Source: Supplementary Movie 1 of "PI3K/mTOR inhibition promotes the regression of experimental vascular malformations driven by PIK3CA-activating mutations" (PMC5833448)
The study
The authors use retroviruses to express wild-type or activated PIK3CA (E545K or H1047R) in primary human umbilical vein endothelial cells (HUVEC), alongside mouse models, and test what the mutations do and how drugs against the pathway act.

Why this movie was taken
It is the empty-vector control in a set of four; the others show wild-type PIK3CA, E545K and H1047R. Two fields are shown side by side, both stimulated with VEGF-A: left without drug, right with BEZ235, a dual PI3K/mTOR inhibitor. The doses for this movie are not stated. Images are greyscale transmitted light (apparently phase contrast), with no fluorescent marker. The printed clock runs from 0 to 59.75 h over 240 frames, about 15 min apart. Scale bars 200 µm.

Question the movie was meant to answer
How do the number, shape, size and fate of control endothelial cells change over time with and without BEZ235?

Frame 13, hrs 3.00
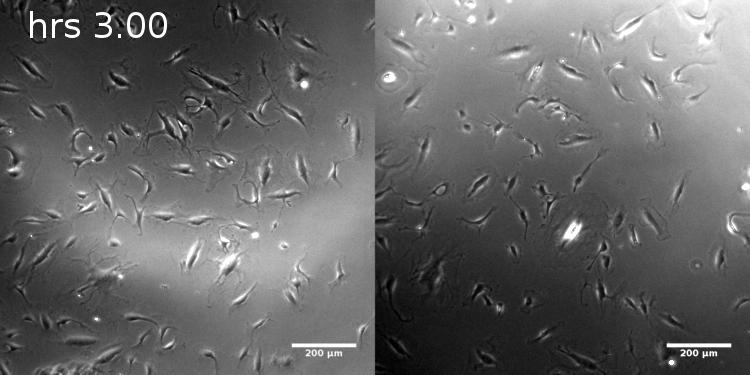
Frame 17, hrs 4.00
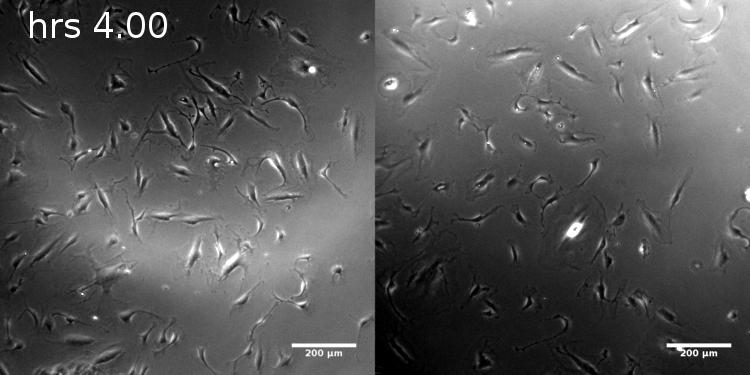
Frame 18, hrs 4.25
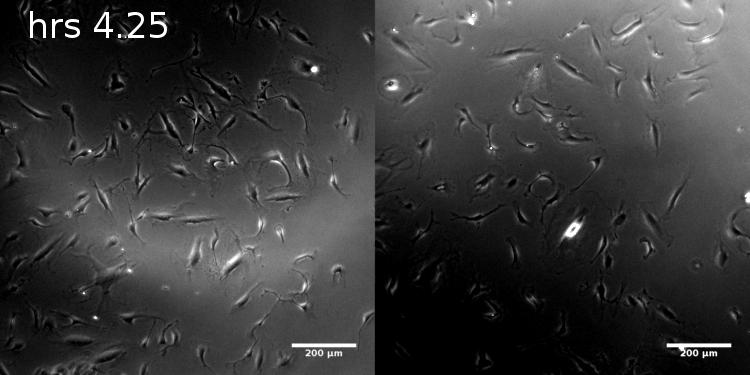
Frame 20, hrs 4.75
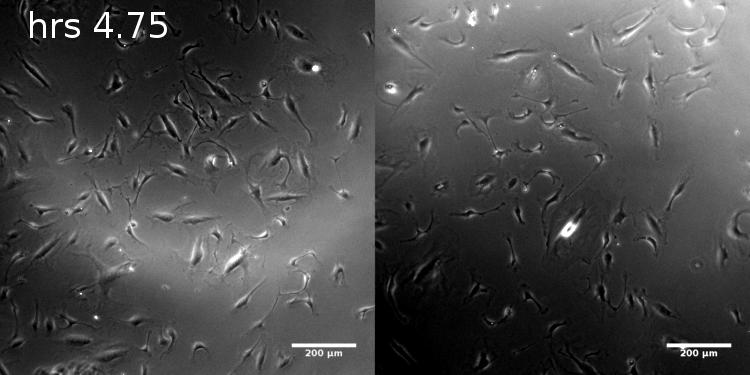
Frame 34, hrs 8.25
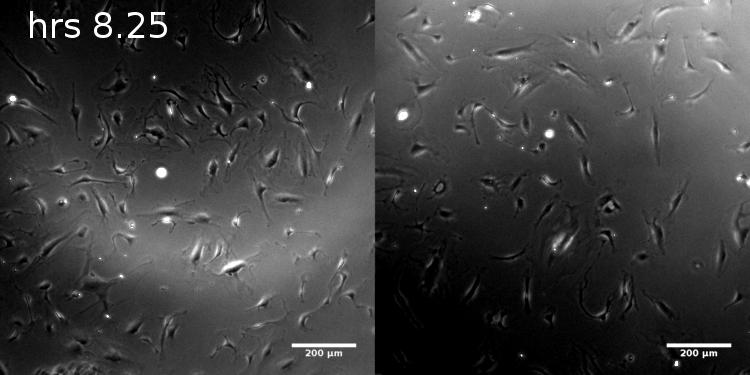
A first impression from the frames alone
Division is confined to about the first 19 h although the cells stay subconfluent. Seen: the notes record at least 18 divisions between about 1 and 19 h. Later rounded cells that were examined gave no clear daughters, and number falls back near its start by 59.75 h. Established: sparse HUVEC with adequate growth factors normally keep cycling, and PI3K/mTOR inhibition or mitogen loss can block new S-phase entry while cells past the restriction point still divide. Inference: committed cells finished and few new ones entered. If the whole culture was in fact BEZ235-treated, this is one pattern that could result; factor depletion, viral stress or phototoxicity would look similar.

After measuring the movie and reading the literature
Control cells stop dividing after 19 hours
In the "control" movie all 21 clear cell divisions fall in the first 19 hours and none in the next 41, in both halves, but the two halves are overlapping pictures of one dish, so the movie cannot compare with and without drug and probably shows a drug-treated dish twice.

First, what cannot be tested: nothing in the pixels says whether this dish received drug or when, and there is no cell-cycle marker. The cause of the stop is therefore inferred.

The stop itself is real. Scoring 280 rounding events with times hidden, I called 21 clear mitoses: a flat endothelial cell becomes a bright disc, then two daughters spread. 21 of 21 end by 18.75 h and 0 fall in the remaining 41 h, where about 45 would be expected at the early rate. When real mitotic discs were planted into the movie, the detector found 83 of 84 early and 84 of 84 late. In the other movies the same eye found 35 clear mitoses after frame 76. All eight panels share brightness jumps (r 0.88-0.97), so they were filmed in one run, and a run-wide fault is unlikely.

The two halves of this movie are not two cultures. The left panel's top strip is the right panel's bottom strip at one fixed offset in 12 of 12 frames, with pixel correlation 0.76-0.87. The caption says left is without and right is with BEZ235. One culture cannot be both, so the movie offers no drug comparison and its halves do not replicate each other.

Was this culture treated? One panel of each other movie stops in a similar way: WT right 7 then 0, E545K left 6 then 1, H1047R left 9 then 2; partners continue, 14 then 5, 10 then 13, 8 then 14. The paper reports that BEZ235 stops proliferation and lowers EdU, and untreated empty-vector cells keep gaining impedance at 18-36 h almost as fast as WT. I put a treated culture shown twice at about 70%.

Measurements against it: WT left, captioned untreated, also slows; the WT contrast is not significant (p 0.28) and the E545K one is marginal (p 0.086); in both mutant movies the stopping side is the one captioned untreated, so a swap must be assumed; cell-body counts do not fall in E545K left; and large cells persist in both mutant left panels, although the paper says the drug kills them rapidly.

A lag before divisions cease fits cells past G1 commitment finishing their cycle, and BEZ235's G1 block and growth inhibition are known. The reader's claim that number returns to its start is not supported by rough counts. The biology is ordinary; the useful result is the caution about the movie's panels.

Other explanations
(1) Both panels are one untreated empty-vector culture that ran out of growth drive, about 22%. For: WT left slows too; empty-vector EdU is the lowest with VEGF-A (about 20-25%, Figs 3b, 5b); the caption allows it for the left panel. Against: 0 late divisions here against 5 in WT left (p 0.018); impedance still rises at 18-36 h (Figs 3a, S1E), though impedance also reports spreading. (2) Incubator, lamp or phototoxic effect common to the run, under 5%: panels filmed in the same run divide to about 57 h. A fault local to this well is not excluded. (3) Late detection failure, under 2%: 84 of 84 planted late discs found. (4) Captions right and mutants resistant to BEZ235: does not explain why the mutant panels captioned untreated nearly stop, and Fig 5b shows BEZ235 lowering EdU in both mutants.

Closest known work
PMC5833448 (source, opened): nearest. BEZ235 stops proliferation of these HUVEC; same effect, but no division timing, and this movie's left panel is captioned untreated. PMC3348043 (opened, passages): BEZ235 raises G1 and lowers S in tumour cells by flow cytometry and blocks VEGF-induced Akt signalling in HUVEC; no live division counts. PMC3882101 (opened, passages): BEZ235 inhibits HUVEC growth at 72 h by MTT; endpoint only. PMC9912616 (opened, passages): restriction-point commentary; the commitment logic, in other cells. PMC1481568 (abstract in search only): mitogen need in G1 and G2. What is left as new is the timing in this run and the overlap of the two panels.

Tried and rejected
A split-blob finder gave 426 mostly false strips and was dropped after 126 were viewed. A first disc detector returned no output and was rewritten. Other panel pairs were searched for duplicated fields; only the main movie's two panels match. Giant-cell rounding and late bright single cells were examined and rejected as mitoses. Dark-body counts are a rough proxy, so no per-cell rates are given. The other movies were scored with a stricter filter, which can only undercount their late divisions.

